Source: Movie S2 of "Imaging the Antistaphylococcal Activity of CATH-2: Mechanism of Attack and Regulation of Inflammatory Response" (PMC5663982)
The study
The authors use live confocal imaging, electron microscopy, binding assays and macrophage stimulation to study how CATH-2, a 26-amino-acid cationic peptide, acts on a methicillin-resistant S. aureus strain (human isolate WKZ-2).

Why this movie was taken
It follows several live S. aureus cells in one field after adding peptide. Mid-logarithmic bacteria were held in a thin low-melting agarose layer on a coverslip, under 5 mM HEPES buffer, pH 7.4. FITC-labelled CATH-2 (0.5 µM, green) shows where the peptide is; it was added once recording had started. Propidium iodide (PI, 2.5 µM, red) was in the buffer; it stains DNA and is normally kept out by an intact membrane. Four panels, left to right: All (merge), FITC-CATH-2, Propidium Iodide, DIC (transmitted light, cell shape). The printed clock runs from 0.0 to 19.1 min over 142 frames, about 8 s apart if evenly spaced. Scale bars 1 µm.

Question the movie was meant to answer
What happens to the green signal, the red signal and the appearance of each bacterium over time, and do the cells in the field behave alike?

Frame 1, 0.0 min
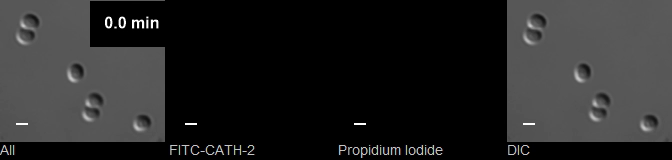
Staphylococcus aureus is a round Gram-positive coccus whose single plasma membrane lies beneath a thick peptidoglycan wall threaded with anionic teichoic acids. The membrane holds in ions and metabolites, sustains the proton motive force and keeps propidium iodide away from the DNA, while the wall carries turgor and builds the cross-wall, or septum, at each division. CATH-2, being cationic, should be drawn to the anionic wall polymers and membrane lipids. In many bacteria such peptides go on to permeabilise the membrane, and some reach targets inside the cell. With peptide and membrane integrity followed together, the experiment can show whether binding and permeabilisation coincide or are separated in time, and whether each cell follows the same course.

At present the bacteria are untreated and their membranes exclude dye: propidium iodide already bathes them, yet none shows signal, including the close-up region. No FITC-CATH-2 is detectable either, as expected before the peptide arrives. DIC shows two single cocci and two pairs, all smooth and sharply contoured. The pairs are probably daughters in late division or not yet separated, as mid-logarithmic growth would predict, so the field offers cells at different cell-cycle stages for comparison. Dye exclusion shows intact membranes but does not by itself prove active metabolism.

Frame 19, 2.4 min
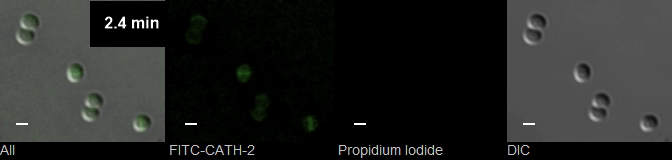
CATH-2 has reached the bacteria and is accumulating on them without yet opening their membranes to propidium iodide. FITC-CATH-2 is clear by 1.1 min as a mid-cell band in the two single cocci, reaches the pairs at about 1.2 to 1.4 min, and then rises in every cell while propidium iodide stays absent and DIC outlines stay smooth. Binding therefore precedes any detectable permeabilisation, although smaller leaks, such as ion loss, would go unseen.

The band is almost certainly the septum, so these "single" cocci are better read as dividing cells. Two membranes flanking a new cross-wall could double the local signal, and septal anionic lipids or young wall may also favour binding; in E. coli, CATH-2 likewise labels the septum of dividing cells more strongly [PMC5021996]. The two pairs label less than half as strongly and without such a band, consistent with daughters past septation. A faint rim is already outlining each daughter, which favours wall or membrane binding over a cytoplasmic pool, though the grainy interior signal leaves this tentative. Cell-cycle stage thus probably shapes early binding.

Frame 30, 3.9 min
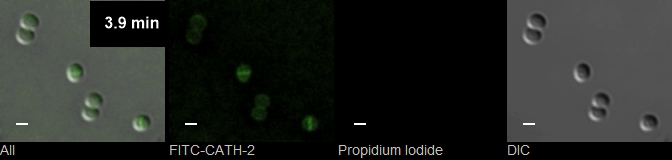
CATH-2 goes on loading the envelope of still-sealed bacteria, but more slowly than at first: FITC signal rises by roughly a third in the central septating coccus and by about half in most other cells, with most of the gain in the septating cells made by about 3.2 min. A falling rate could mean that the accessible anionic sites are filling. The bulk supply is not running out, because FITC signal in the surrounding medium more than doubles over the same interval, but the medium stays dimmer beside the cells, consistent with local depletion as they take peptide up.

The rims on the paired daughters persist and strengthen, supporting binding at the wall or membrane. In the septating cells the band spans the whole width and keeps its place, suggesting a closed or nearly closed cross-wall, although optical blur could make a partial ring look continuous. A peptide this small could probably reach it through the porous wall. Propidium iodide remains excluded and DIC contours are unchanged, so even the strong septal accumulation has not yet produced a dye-permeable breach.

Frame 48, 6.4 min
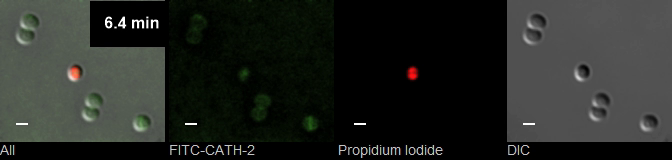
CATH-2 has now breached the membrane of one cell, the central septating coccus, more than four minutes after binding began. Its peptide band persists without propidium iodide at 5.7 min; dye is detectable at 5.8 min and intense by 6.4 min, so the barrier fails abruptly. Propidium iodide fills two lobes with a dimmer line where the band lay, supporting two DNA-containing compartments flanking a septum. Both halves stain by 5.9 min, one more strongly, so the breach may lie at the septum or affect both membranes; the entry point is unresolved.

The cell contracts by roughly a tenth and darkens in DIC in the same eight-second step in which dye appears, suggesting sudden loss of turgor and cytoplasm. The FITC band and rim collapse to a weak internal patch. About a quarter of the FITC signal had already gone just before dye entered, so energy transfer to propidium iodide cannot explain all of the loss; peptide redistribution or release probably contributes.

The other septating cell keeps its band and excludes dye, as do both pairs. Strong septal binding may therefore predispose a cell to permeabilisation, but does not set its timing.

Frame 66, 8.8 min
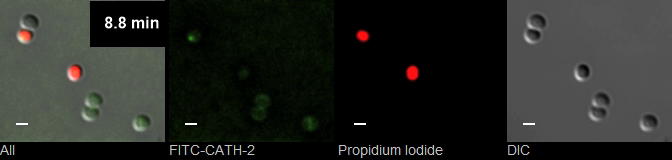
CATH-2 has now breached a second cell, one daughter of the upper pair, while its attached sister still excludes propidium iodide. The two already have separate membranes, so each daughter fails on its own. This daughter had only weak rim labelling and no septal band, yet it failed before the remaining septating coccus, which weakens the idea that septal loading predisposes a cell to breach.

Peptide surges in before the dye does. A bright FITC focus appears at 7.7 min on the side away from the sister, the signal nearly triples by 8.0 min, and propidium iodide becomes clear only then, climbing through 8.8 min as FITC dims. In E. coli, CATH-2 also reaches the cytoplasm before propidium iodide [PMC5021996]. Here the focus could mark an entry site, an aggregate or binding to anionic contents; quenching or peptide loss could explain the dimming. The daughter contracts and darkens in DIC at about 7.8 min.

From the moment the focus forms, the sister loses about four fifths of its FITC signal in roughly a minute, while its shape is unchanged and the lower pair's signal holds. Bleaching would have dimmed both, so the opened daughter is probably drawing peptide off its neighbour, much as LL-37-filled E. coli cells soak up peptide [PMC6298785]. The lower pair and other septating cell remain sealed.

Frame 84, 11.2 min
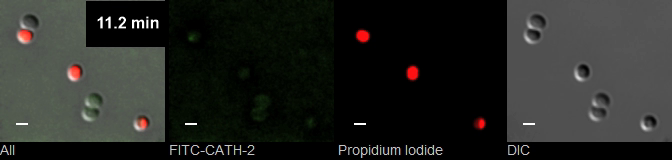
CATH-2 has now breached the remaining septating coccus, and its two halves fail unequally. Propidium iodide is absent at 10.1 min and appears in one half at 10.3 min. That half brightens within a minute, while the other shows only dim stain from about 10.5 to 10.8 min and still lags at 11.2 min. Such a sustained difference suggests that a largely closed septum already separates two cytoplasms, each with its own membrane barrier. The dim half may be leaking more slowly or receiving dye through a residual opening, and some of its signal could be optical blur.

The septal band loses about half its FITC signal between 7 and 10 min while the cell is still sealed, much more than the sealed lower pair loses, so neither quenching by internal dye nor uniform bleaching accounts for it; peptide is probably leaving or being drawn elsewhere. At 10.1 min, just before dye appears, the remaining band condenses to a compact patch that then fades as dye accumulates. The cell contracts and darkens in DIC at 10.3 min, repeating the earlier breaches.

Both septating cells have now failed, against one of four paired daughters, suggesting some septal vulnerability in a very small sample. The upper sister and lower pair still exclude dye.

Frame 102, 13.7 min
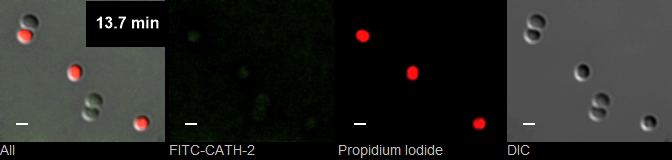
CATH-2 opens no further cells in this interval; instead, the slower half of the last septating coccus finishes filling with propidium iodide. Its stain climbs steadily from 11.2 min and nearly matches its partner by 13.7 min, about three minutes against under one for the first half. This rise shows that the earlier dim signal was not just optical blur: dye was really entering a second compartment against more resistance. That half may have a smaller membrane lesion of its own, or dye may be seeping through an incomplete or damaged septum. The first half looks saturated, so equal brightness need not mean equal dye.

The lower pair and upper sister still exclude dye, and DIC contours are steady. FITC-CATH-2 nevertheless fades by about a quarter on the sealed lower pair, where quenching by internal propidium iodide cannot be the cause, and it fades in the surrounding medium too. The first opened coccus keeps its small internal patch almost undimmed, so bleaching alone is a poor explanation. Opened cells, rich in anionic contents, are probably holding peptide while free and surface-bound peptide declines.

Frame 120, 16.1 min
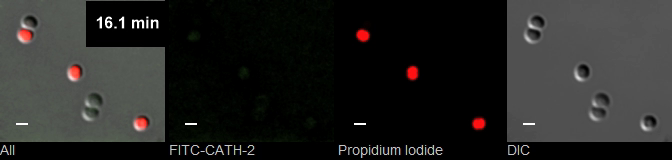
CATH-2 breaks down a fourth cell in this interval, the upper sister, and does so more slowly than in the earlier failures. Between about 14.3 and 15.3 min this daughter contracts by roughly a sixth and darkens in DIC, a change that took seconds in the cells before it. A very weak FITC signal returns inside it at about 15.2 min, and a faint propidium iodide signal appears over its own body from 15.7 to 15.8 min and is still rising at 16.1 min. Glare from the neighbouring daughter is not the source, because that cell had been saturated for more than six minutes with no signal over the sister.

Contraction leading dye by a minute suggests that ions, water and small solutes escape first, through lesions too small or too few to pass much propidium iodide. This daughter had lost nearly all its visible peptide when its neighbour opened, so scarce peptide may explain the slow, partial failure; that remains a guess.

The lower pair keeps excluding dye and holds its DIC contours with a trace of peptide rim. The three strongly stained cells stay small, dark and unburst, their DNA enclosed, consistent with membrane failure inside a wall that still holds its shape. Their compact FITC patches now stand out above a fading medium.

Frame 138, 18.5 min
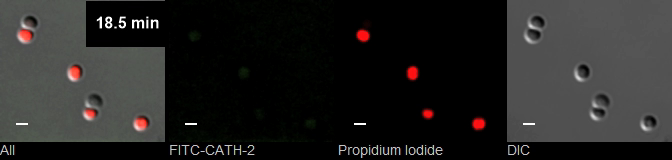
CATH-2 has now breached a fifth cell, the lower daughter of the lower pair, showing that a cell can remain sealed for over 15 minutes after binding begins. The daughter contracts and darkens in DIC at about 16.4 to 16.6 min as its faint FITC signal gathers into a patch and doubles. Propidium iodide is first detectable at 16.8 min and climbs steadily to strong staining by 18.5 min while FITC dims. Loss of volume and peptide entry thus lead dye entry by some 20 seconds. The dye rises more slowly than in the first septating cell; a smaller lesion, perhaps reflecting less available peptide, could explain that pace.

Its sister still excludes dye and keeps its size, again showing separate membranes failing independently. That sister loses about half its remaining rim signal within about 20 seconds of the daughter opening, then most of the rest. This repeats what happened in the upper pair and supports the idea that an opened cell draws peptide from its neighbour.

The upper sister's propidium iodide keeps creeping up but stays less than a tenth as bright as the other opened cells. It has contracted fully yet admits little dye, as a slow leak would.

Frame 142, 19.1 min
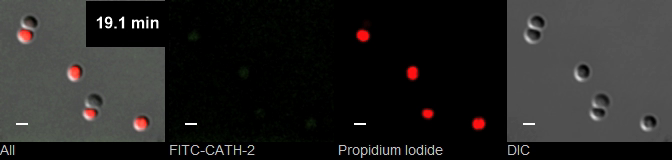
CATH-2 opens no further cell in this last half minute; the lower daughter of the lower pair is still gaining propidium iodide slightly, and the upper sister keeps its faint stain. That stain is centred on its own body and has crept upward for more than three minutes, so it is a slow leak into an already contracted cell. Why so little dye enters is unclear: the lesion may be small, or less DNA may be accessible. The last cell, the lower pair's other daughter, shows neither dye nor contraction.

The cells therefore share a sequence but not a schedule. Peptide binds all within minutes, then membranes fail one by one: dye first appears near 5.8, 7.8, 10.3, 15.7 and 16.8 min. Both septating cells and three of four paired daughters have failed, each compact and unburst, four with strong dye and one with little. Such scatter suggests a chance-dependent membrane failure, perhaps biased in timing by septation and by how much peptide neighbours leave. The strongly stained cells keep small FITC patches, whereas the sealed daughter has lost its visible peptide, so its survival may reflect sparing. Dye entry strongly suggests, but does not itself prove, death.

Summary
CATH-2, a cationic peptide, binds the anionic envelope of S. aureus and later breaks the membrane barrier that keeps propidium iodide from DNA. FITC-CATH-2 appeared from about 1.1 min, first as a mid-cell band, almost certainly the septum, in two dividing cocci, then as weak rims on four paired daughters, all still sealed at 3.9 min. Membranes then failed one at a time, with dye first seen in the central septating coccus near 5.8 min, one upper daughter near 7.8, the other septating coccus near 10.3 (its second half filling until about 13.7), the upper sister near 15.7 and one lower daughter near 16.8. The upper sister contracted slowly from about 14.3 to 15.3 min and then took up only a little dye. In the other four, FITC signal gathered into an internal patch or focus just before or as dye appeared, then dimmed. Every failing cell contracted and darkened in DIC without bursting, with or before dye entry, probably through lost turgor or contents inside an enduring wall. At 19.1 min only one lower daughter still excluded dye and kept its size.

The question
The cells share a sequence but not a schedule. Peptide binding comes first (sealed, labelled cells at 3.9 min); minutes later FITC redistributes, the cell contracts and propidium iodide enters (compare 3.9 with 11.2 min). They differ in binding pattern, time of breach and filling rate: at 16.1 min three cells are strongly stained and a fourth is contracted and faintly stained; at 19.1 min five of six admit dye, four of them strongly, counting each septating coccus as one cell. The movie therefore answers clearly on order and heterogeneity, but only partly overall. Peptide fate after breach remains uncertain, because quenching by propidium iodide, redistribution and some bleaching could all dim FITC. Six cells cannot establish a cell-cycle effect, and dye entry does not prove death.

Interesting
1. Septating cells concentrate CATH-2 at mid-cell, and both are breached by 10.3 min, but so are three of four paired daughters by the end, one of them before the second septating cell. Septal lipids or new wall may bind peptide and create weak points, or two apposed membranes may simply double the signal. Localisation is strong, and matches CATH-2 on E. coli [PMC5021996]; vulnerability is weak. Test: FtsZ and membrane markers, with breach times across many staged cells.

2. Sister compartments fail separately, including the unequal halves of one septating coccus (11.2 min). Each membrane probably fails by chance, with a closed septum protecting the second half. Confidence is high for daughters, moderate for halves. Test: photobleach cytoplasmic GFP in one half to check continuity, then add peptide.

3. Each still-sealed sister loses its FITC rim as its attached sister opens: the upper one drops by about four fifths within roughly a minute from 7.7 min, while the lower pair holds steady, and the lower one halves at about 16.5 min. Bleaching cannot be so local or so well timed, so opened cells probably absorb peptide from their neighbours, as LL-37-treated E. coli do [PMC6298785]. Whether this spares the neighbour is less sure: the depleted upper sister still failed about seven minutes later, slowly and with little dye. Test: a photostable label, varying cell density, and pre-killed neighbours.

